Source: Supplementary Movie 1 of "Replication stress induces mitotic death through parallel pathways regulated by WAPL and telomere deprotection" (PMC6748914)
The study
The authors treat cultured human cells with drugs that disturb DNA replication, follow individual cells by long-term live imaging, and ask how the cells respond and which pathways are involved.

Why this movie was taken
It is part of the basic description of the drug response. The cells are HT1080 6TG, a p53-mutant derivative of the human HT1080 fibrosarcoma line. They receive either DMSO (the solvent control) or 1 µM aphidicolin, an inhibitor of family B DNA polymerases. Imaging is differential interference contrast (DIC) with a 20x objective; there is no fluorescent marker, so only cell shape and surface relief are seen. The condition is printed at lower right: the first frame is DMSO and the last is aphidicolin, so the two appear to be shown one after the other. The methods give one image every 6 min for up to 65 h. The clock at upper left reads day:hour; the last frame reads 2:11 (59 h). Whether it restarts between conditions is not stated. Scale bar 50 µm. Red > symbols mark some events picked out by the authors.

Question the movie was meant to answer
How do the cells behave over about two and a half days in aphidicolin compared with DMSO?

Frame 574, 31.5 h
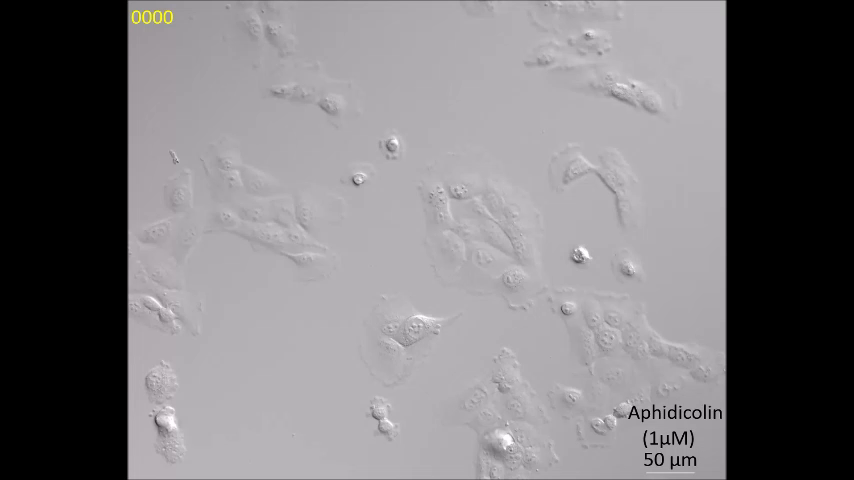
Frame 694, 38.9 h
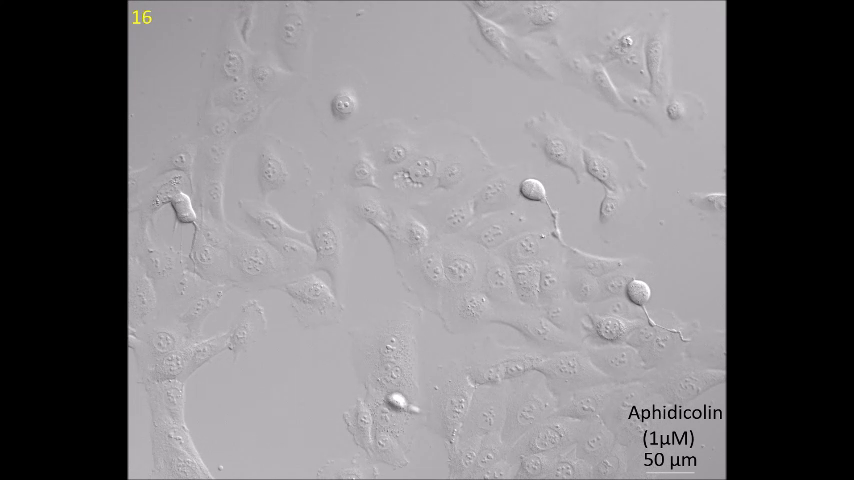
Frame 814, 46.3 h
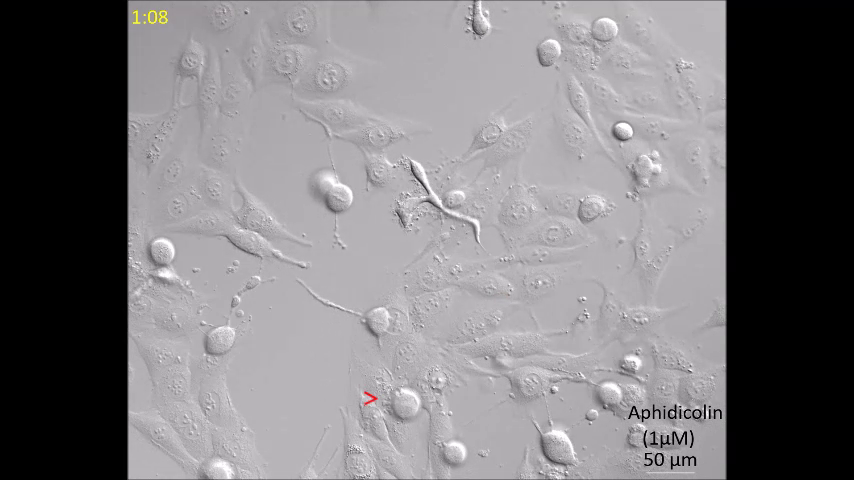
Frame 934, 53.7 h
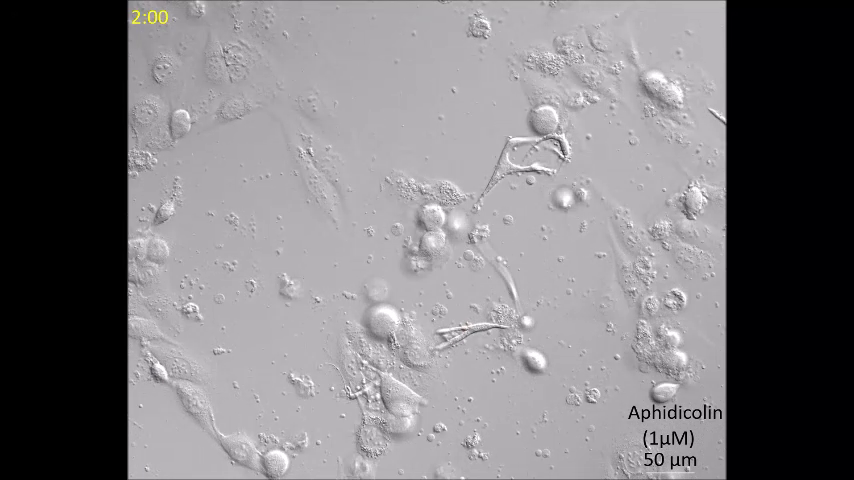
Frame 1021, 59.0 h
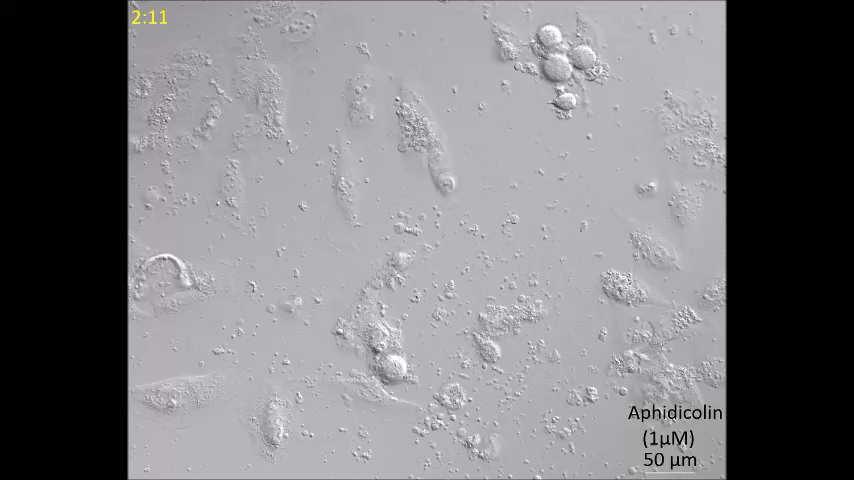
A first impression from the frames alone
Dying cells turn into smooth, branched ribbons instead of only breaking into fragments. Frames: after blebbing, several corpses become long, smooth, high-relief ribbons with two or more arms. At 48 h one forms an open mesh. Later frames show a small ball at the apex of two nearly straight arms, a shape seen again about 13 clock frames later nearby, though it may not be the same ribbon. Established: apoptotic cells usually bleb and fragment, and some form long membrane protrusions. Inference: the corpse may be pulled between remaining adhesions by late actomyosin contraction, or its spread footprint may roll up as it peels. The straight arms and persistence suggest a stiff or tensioned body. The background does not explain this stage, and no ribbon is obvious in DMSO.

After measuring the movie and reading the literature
Some dying cells become ribbons, then balls
In aphidicolin-treated HT1080 cells, 5 of 11 dying cells that the authors had marked drew out, after bubbling, into long smooth ribbons for about an hour and then pulled back towards a compact ball.

What cannot be said comes first. No movie labels actin, microtubules, membrane or caspases, and none shows another cause of death. The controls contain too few deaths to compare. So neither the cause of the ribbons nor their link to this death programme is tested.

What is seen is solid. Some cells dying in aphidicolin bleb, then draw out into smooth, thick, often branched ribbons, and then shorten into a ball. In the clearest case a round cell blebs at frame 805, is a Y about 107 µm long at 813 and a single ball at 821, about 2.2 h in all. Its long axis rises from 48 to 132 px and falls to 33 px, with one pixel close to 1 µm. The mesh and the first apex-ball shape belong to one body; the second is a different body that enters focus later. The first reader's idea that ribbons persist is therefore wrong.

To get a count without choosing, I followed the deaths that the authors had marked. Five of 11 made a clear long ribbon: 1 of 5 in Movie 1 and 4 of 6 in Movie 2. Three elongated only partly or out of focus, and three showed none or were lost. The stage is common but not universal. In Movie 3 both labelled cells put out arms, with chromatin near the junction, so ribbons are cell remnants, not debris.

Several measurements do not help or go against the story. My automatic detector found more ribbon-like objects in DMSO, because it flags living spindle cells. Green signal is visible in ribbons but roughly halves, and the masks are poor, so I do not claim an intact membrane. The BAX BAK movie shows no ribbon, but it has few deaths and blurred relief.

Rolling up of a spread footprint fits poorly, since a compact cell comes before the long one. Pulling between adhesions remains open, although some arms swing out of focus.

The paper, in the passages and figures opened, sorts deaths by chromosomes and does not describe ribbons. Fig. 2a shows an elongated corpse at 6:42 without comment. The nearest known result is in monocytes: long protrusions appear as blebbing ends, in about 45% of blebbing cells, but they are thin, beaded, free of nuclear material and shear off. Genotoxic drugs are also known to give irregular-shaped apoptosis with spikes. Thick ribbons that retract are the remaining detail. I score this as a new case of a known kind.

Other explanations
1) Actomyosin pulling between remaining adhesions (about 25%): for, straight arms with far tips touching cells or debris (A, D, E), and actomyosin contraction is reported to control the monocyte structures; against, some arms curve and swing out of focus (931-935, 961-963). Not tested. 2) Rolling up of a spread footprint (about 8%): for, some dying interphase-like cells contract from a flat grainy area; against, in A, E and the marked Movie 2 cells a compact blebbing cell comes first and then lengthens. 3) Debris or retraction fibres (about 5%): against, thick, continuous with the cell, ends as a cell-sized ball. 4) Encoding artefact (under 2%): against, continuous over frames, in three movies. 5) Specific to replication stress or to mitotic death: cannot tell. Interphase deaths were not counted, and Fig. 2a shows a tapered interphase death.

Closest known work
PMC4490561 (opened, passages), nearest for shape and order. Same: as blebbing ceases, protrusions extend rapidly from apoptotic THP-1 monocytes, up to eight cell lengths, in about 45% of cells that had blebbed; controlled by actomyosin contraction and apoptopodia formation. Differs: thin beaded strings that shear into apoptotic bodies, nuclear material kept in the cell body; here thick smooth arms into which most of the body is drawn, chromatin at the junction, then retraction to a ball.
PMC5713361 (opened, passages), nearest for stimulus. Same: genotoxic drugs in H460, HeLa, MCF7 and LLCPK-1α give irregular-shaped apoptosis with membrane protrusions or microtubule spikes. Differs: HT1080, aphidicolin and ball-ending ribbons are not in the passages read.
PMC8087448, PMC10778383 (abstracts only): ROCK1-driven contraction; inducible blebbing in HT1080.
Left as new: thick branched ribbons that retract, in HT1080 deaths under aphidicolin, several from marked mitotic deaths.

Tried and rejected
Whole-field ribbon detector: DMSO 2418 against aphidicolin 662 in Movie 1, 16 against 371 in the control and aphidicolin parts of Movie 2; directions conflict, false positives, not used. Single-event masks: first run partly filled the frame; second run tracks A well, but C misses an arm, E is cut at the box edge, and F is wrong in several frames. D was measured only in a check, with its round neighbour included. Green retention: not measurable. One ribbon for both apex-ball shapes: rejected. Movie 4 and DMSO as negatives: too few deaths. Primary papers on microtubule spikes were not found by search and not read.

